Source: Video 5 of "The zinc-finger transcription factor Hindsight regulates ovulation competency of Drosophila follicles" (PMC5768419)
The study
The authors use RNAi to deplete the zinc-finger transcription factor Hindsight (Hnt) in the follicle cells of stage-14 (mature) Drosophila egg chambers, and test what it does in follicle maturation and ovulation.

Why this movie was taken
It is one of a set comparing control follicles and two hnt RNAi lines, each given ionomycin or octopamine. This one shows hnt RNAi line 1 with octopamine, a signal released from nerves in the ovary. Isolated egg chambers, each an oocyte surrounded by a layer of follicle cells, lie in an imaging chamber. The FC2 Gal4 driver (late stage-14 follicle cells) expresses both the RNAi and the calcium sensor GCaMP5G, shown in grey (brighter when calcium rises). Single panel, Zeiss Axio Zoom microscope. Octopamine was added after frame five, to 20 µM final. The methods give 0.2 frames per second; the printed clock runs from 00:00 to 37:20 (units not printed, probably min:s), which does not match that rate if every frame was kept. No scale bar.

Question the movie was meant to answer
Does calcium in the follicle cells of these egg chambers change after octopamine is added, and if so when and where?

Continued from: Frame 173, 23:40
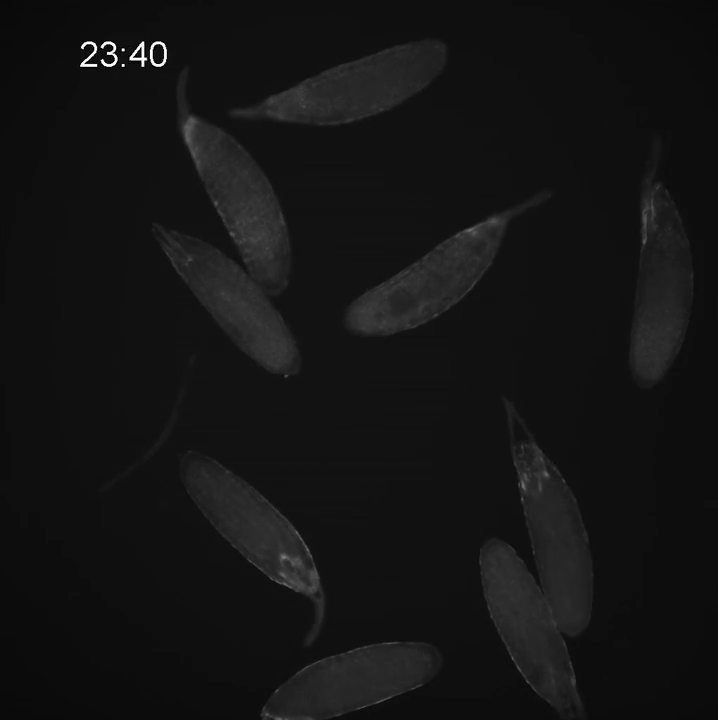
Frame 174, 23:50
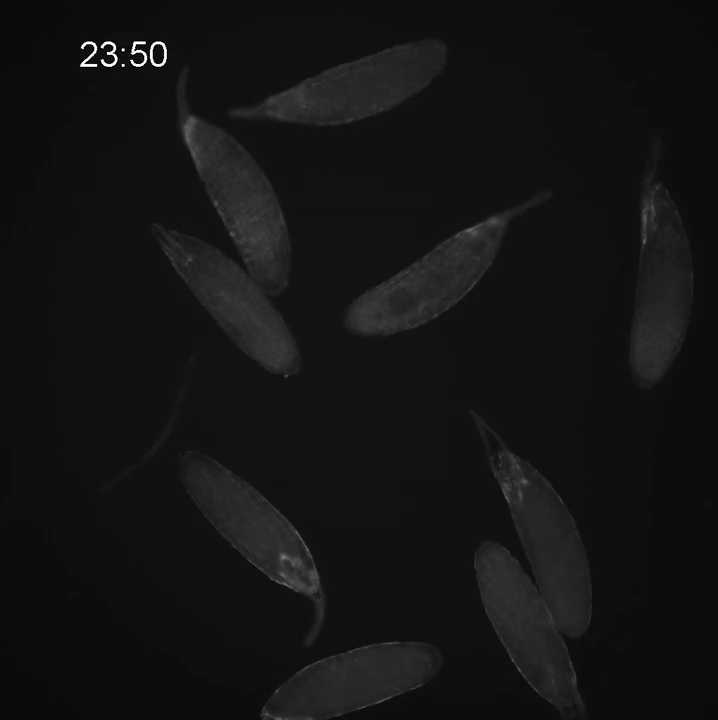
The follicle cells make no new calcium response over these ten seconds. GCaMP stays low in the broad layer and at every visible posterior end, and the other chambers look unchanged.

The lower-right chamber makes a larger, faster swing than in the previous step, its anterior swinging round while its posterior stays nearly in place. This time its neighbour tips slightly the same way at its own posterior end, so the two are probably coupled where their flanks touch, by adhesion or by fluid dragged between them. Neither chamber shortens or bends, which again argues against contraction.

The anterior strands travel with the swinging chamber, but look slightly dimmer and closer together, while a small ring at the appendage base stands out more clearly. A slight roll of the chamber probably explains this better than falling calcium. Neither chamber brightens where they touch, so the jostling evokes no visible calcium rise, and both layers look unbroken.

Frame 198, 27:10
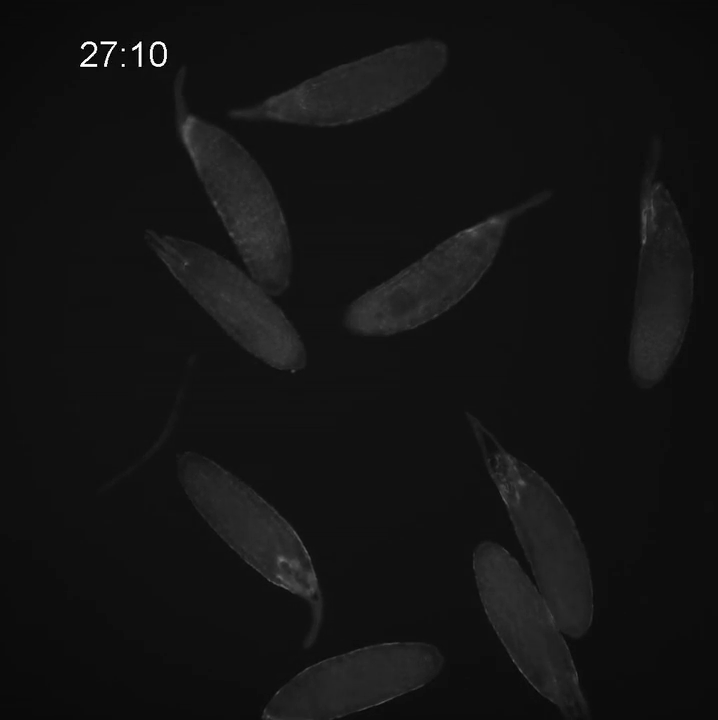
The follicle cells make no further calcium response by almost 27 minutes after octopamine. GCaMP stays low in the broad layer and at every visible posterior end, and the anterior strands of the lower-left, lower-right and right-hand chambers keep their patterns, at most slightly dimmer. Such slight dimming fits bleaching as well as falling calcium, and slow sampling could not hide a sustained rise.

The left chamber goes on turning slowly about its middle, by about 4 degrees here, near where its flank touches its neighbour's posterior: its anterior swings away from the neighbour while its posterior moves the opposite way. The appendage-base spot and the speck at the posterior tip travel with it, and its shape holds, so this is probably passive settling or fluid drift. Neither chamber brightens at the contact. The lower-right chamber's swing all but stops after the first seconds.

The follicle layers remain visibly closed. That nothing stronger follows the early weak rise fits poor octopamine signalling after Hnt loss, but adds nothing about where the pathway fails.

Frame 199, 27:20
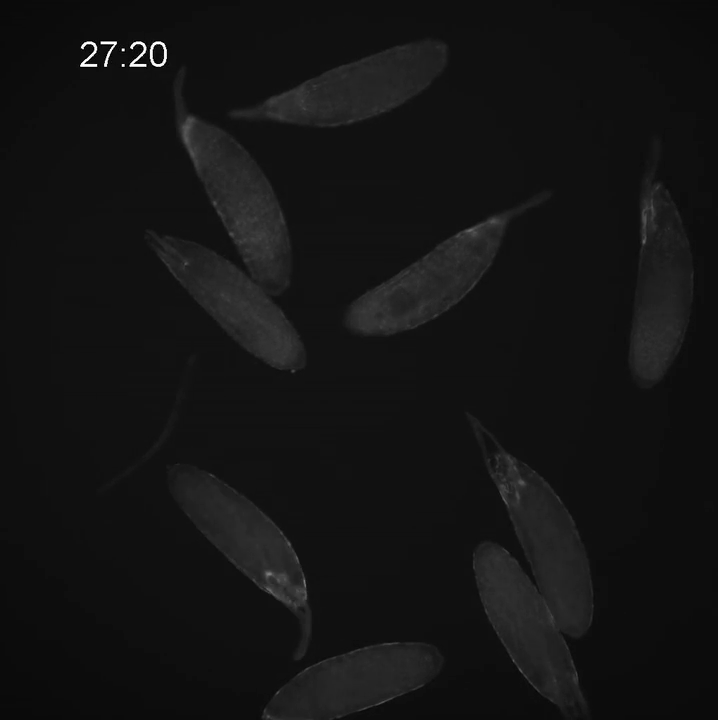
The follicle cells make no new calcium response in these ten seconds, about 27 minutes after octopamine: GCaMP stays low in the broad layer and no visible posterior end brightens.

The lower-left chamber, until now one of the stillest, slides sideways across its long axis. Its posterior, anterior and dorsal appendages shift together by nearly the same amount, without shortening, bending or obvious turning, while its neighbours stay put. That rules out a shift of the whole dish and argues against contraction; the chamber probably came loose from the floor and was carried by a local current.

Its anterior strands travel with it in much the same pattern, as cells or folds fixed in the layer would. The flank line sharpens and shows further toward the posterior, and the strands look slightly dimmer, but a small roll or refocusing during the slide explains this better than a calcium change. This chamber is therefore no longer a steady reference for brightness. No layer has visibly opened.

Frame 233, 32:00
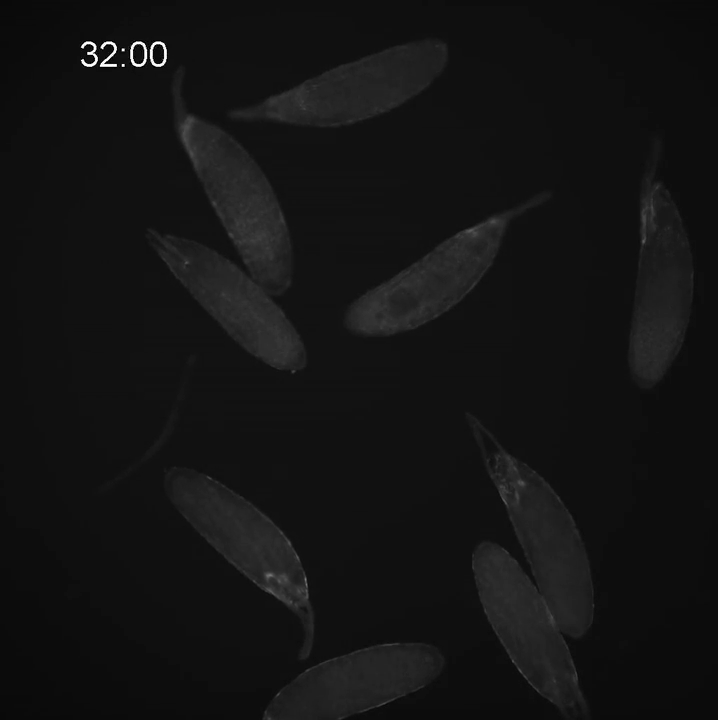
The follicle cells make no further calcium response to octopamine by about 31 and a half minutes: GCaMP stays low in the broad layer, and no wave, pulse or posterior rise appears in any chamber. With nearly all the chambers now still, movement is unlikely to be hiding a large response.

The signal change is a slow, shared loss. The spots along the upper-left chamber's flank soften and its surface dims, and the anterior strands of the lower-left, lower-right and right-hand chambers keep their patterns while losing about a tenth. Eggshell appendage tips lose nearly as much, so bleaching is the likeliest cause and little fall in calcium need be assumed.

The lower-left chamber has stopped sliding and only turns slightly, probably settling. All visible follicle layers remain closed. The long absence of any stronger response fits poor octopamine signalling in these Hnt-depleted cells; whether the weak early rise has since subsided cannot be told from this fading signal.

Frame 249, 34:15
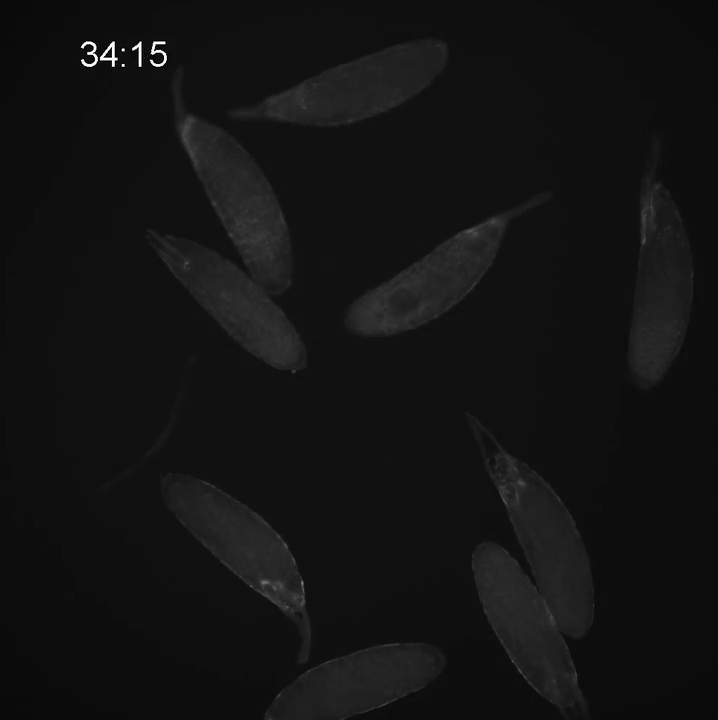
The follicle cells show no further calcium response almost 34 minutes after octopamine: GCaMP stays low in the broad layer, with no wave, pulse or posterior rise in any chamber.

For most of this interval the chambers lie nearly still and their anterior strands hold almost steady. Then, between about 33:50 and 34:15, the lower-left chamber slips a short way. Its posterior, anterior strands and dorsal appendages move together without shortening, so a local current or loss of grip on the floor is more likely than contraction. Its strands dim and change shape slightly only with this slip, which fits a small roll or focus change better than falling calcium. Its posterior tip has a dimmer cap, but this was there before the move and its outline stays closed, so it is not evidence of rupture.

The strands are fixed cells, since they travel with the chamber. Because the same strands dimmed and then brightened earlier, they are not just eggshell, and part of what persists may still be raised calcium.

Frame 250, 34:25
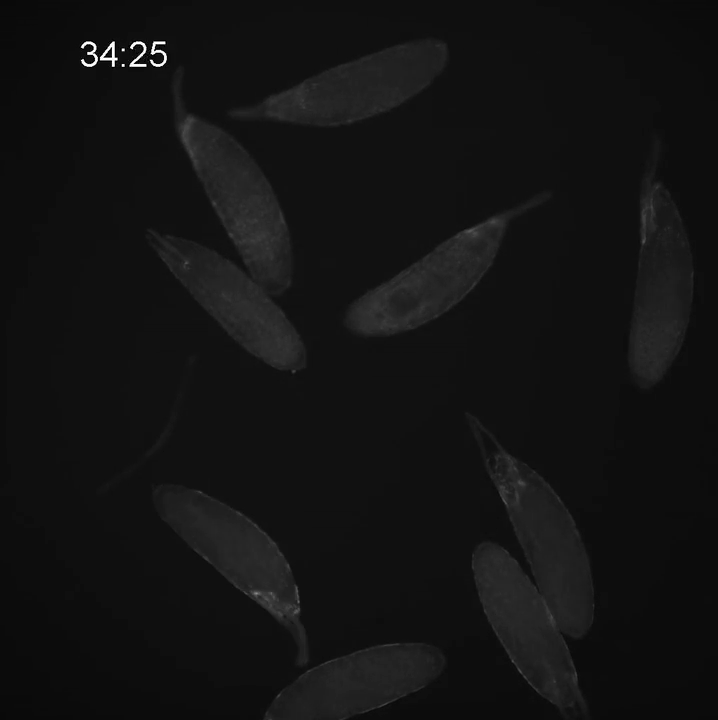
The follicle cells make no new calcium response in these ten seconds, about 34 minutes after octopamine. GCaMP stays low in the broad layer and at every visible posterior end, and the other chambers look unchanged.

Only the lower-left chamber moves, continuing its slip. Its posterior travels farthest, its appendage base less, and its dorsal appendage tips hardly at all, so it pivots about the appendages, which may be catching on the floor. It also seems to roll: the anterior strands shift across the body toward one flank and bunch together, and that flank's outline looks more hollowed near the appendages. The strands brighten slightly in places as they bunch, which layered cells seen more edge-on would explain without any calcium rise. This directly shows how orientation alone can alter the anterior signal.

The dimmer posterior cap keeps about the same extent. A layer sliding off the egg should enlarge it, so there is no sign of progressing rupture, though a small, fixed gap cannot be excluded.

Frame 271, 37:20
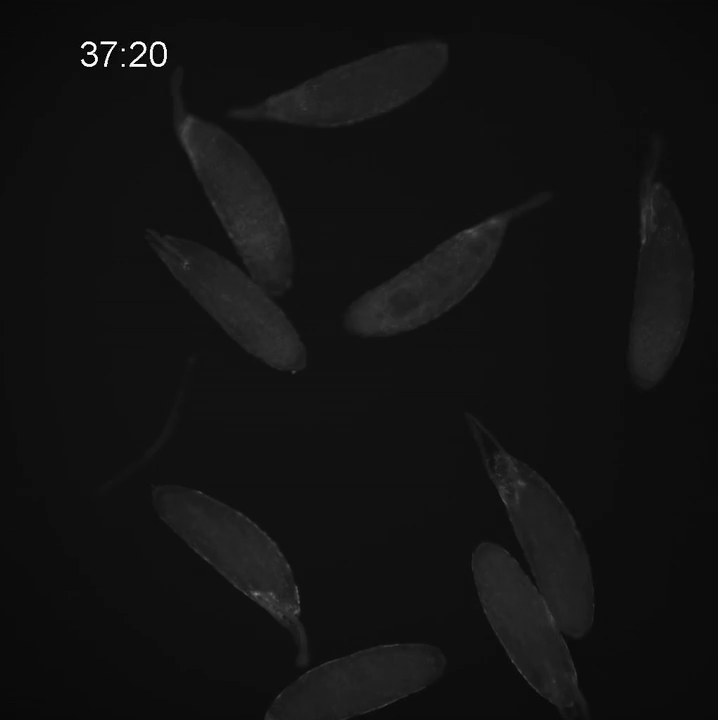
The follicle cells end the movie without a strong or broad calcium response, about 37 minutes after octopamine. GCaMP stays low across the main layer, with no wave, pulse or posterior rise, and the anterior strands keep their pattern, slightly dimmer. The lower-left chamber has stopped slipping and nearly all the others lie still, so movement is not masking a large signal.

The central chamber has a round, dimmer patch in its posterior half. The patch was already there and does not clearly grow, so local sensor loss, thinner coverage or oocyte contents are more likely than a spreading opening. No layer visibly ruptures; in the control movie the clearest rupture comes only at about 31 minutes, so this is weak evidence.

Over the whole movie, the response is the weak, mostly anterior rise from about 4 to 9 minutes after octopamine, seen in all nine chambers. The control's broad layer brightens about threefold at nearly the same time, and in the ionomycin movie of this same RNAi line most chambers brighten strongly. So these cells and their sensor can report calcium, and the weakness lies between octopamine and the calcium rise, perhaps at Oamb, whose expression in mature follicle cells depends on Hnt in other work (PMC7239656).

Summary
In normal flies, octopamine acts through Oamb to raise follicle-cell calcium, which activates Mmp2 so that the layer breaks at the posterior and frees the egg. This movie tests the calcium step in Hnt-depleted cells. GCaMP was mostly dim before octopamine (00:00–00:20), apart from strands at several appendage bases and one brighter chamber. After addition, just past 00:20, no chamber responded for about three and a half minutes, as in the control, and anterior signal fell in most chambers. Between roughly 04:05 and 09:30 all nine chambers brightened out of step, mostly at the anterior and along their edges: on average the anterior rose to about 1.8 times its low, the broad layer by only about a fifth. Eggshell appendage tips stayed constant, so this is probably a true but weak calcium rise. Signal then faded slowly to 37:20, largely through bleaching. No wave, pulse or strong posterior rise appeared, and no layer visibly ruptured. From about 11:35 several chambers swung, slid or pivoted without shortening, probably carried passively.

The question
Calcium does change after octopamine, but weakly: it begins at about 04:05 in the top chamber, reaches the last chambers by about 06:35, peaks near 09:30, and is strongest around the appendage bases. Compare 03:35, 05:55 and 09:30. The control starts at about five minutes and its broad layer brightens about threefold, so size rather than timing is affected. The second RNAi line is also below the control, though less so (about 1.5-fold), and two of its chambers ruptured. With ionomycin, most chambers of this RNAi line brighten strongly, so the sensor works and the fault lies upstream of calcium entry itself. In other work Hnt promotes Oamb expression (PMC7239656), which makes reduced Oamb likely, but this movie does not report it. It has no vehicle-only comparison, so spontaneous activity cannot be fully excluded.

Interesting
1. The appendage-base strands fell by about 40% on average in the first three and a half minutes and then rose back to about their starting level, in the same pattern. I am fairly sure they are fixed cells and not just eggshell. Why they begin bright is unclear: handling, a distinct anterior population, or more sensor. A calcium-insensitive red protein beside GCaMP, and vehicle-only chambers, would separate these.

2. The central chamber's round, dim posterior patch is visible throughout, without clearly growing. It could be missing, dead or sensor-poor cells, or oocyte contents showing through. My confidence in any cause is low. Membrane, nuclear and viability stains would test it.

3. After the peak, GCaMP in body and anterior fell by a little under half to about half by 37:20, while eggshell appendage tips fell by about 40%. Bleaching therefore probably explains most of the decline, so calcium may have stayed slightly raised. Imaging at different light doses, with a red reference, would show.

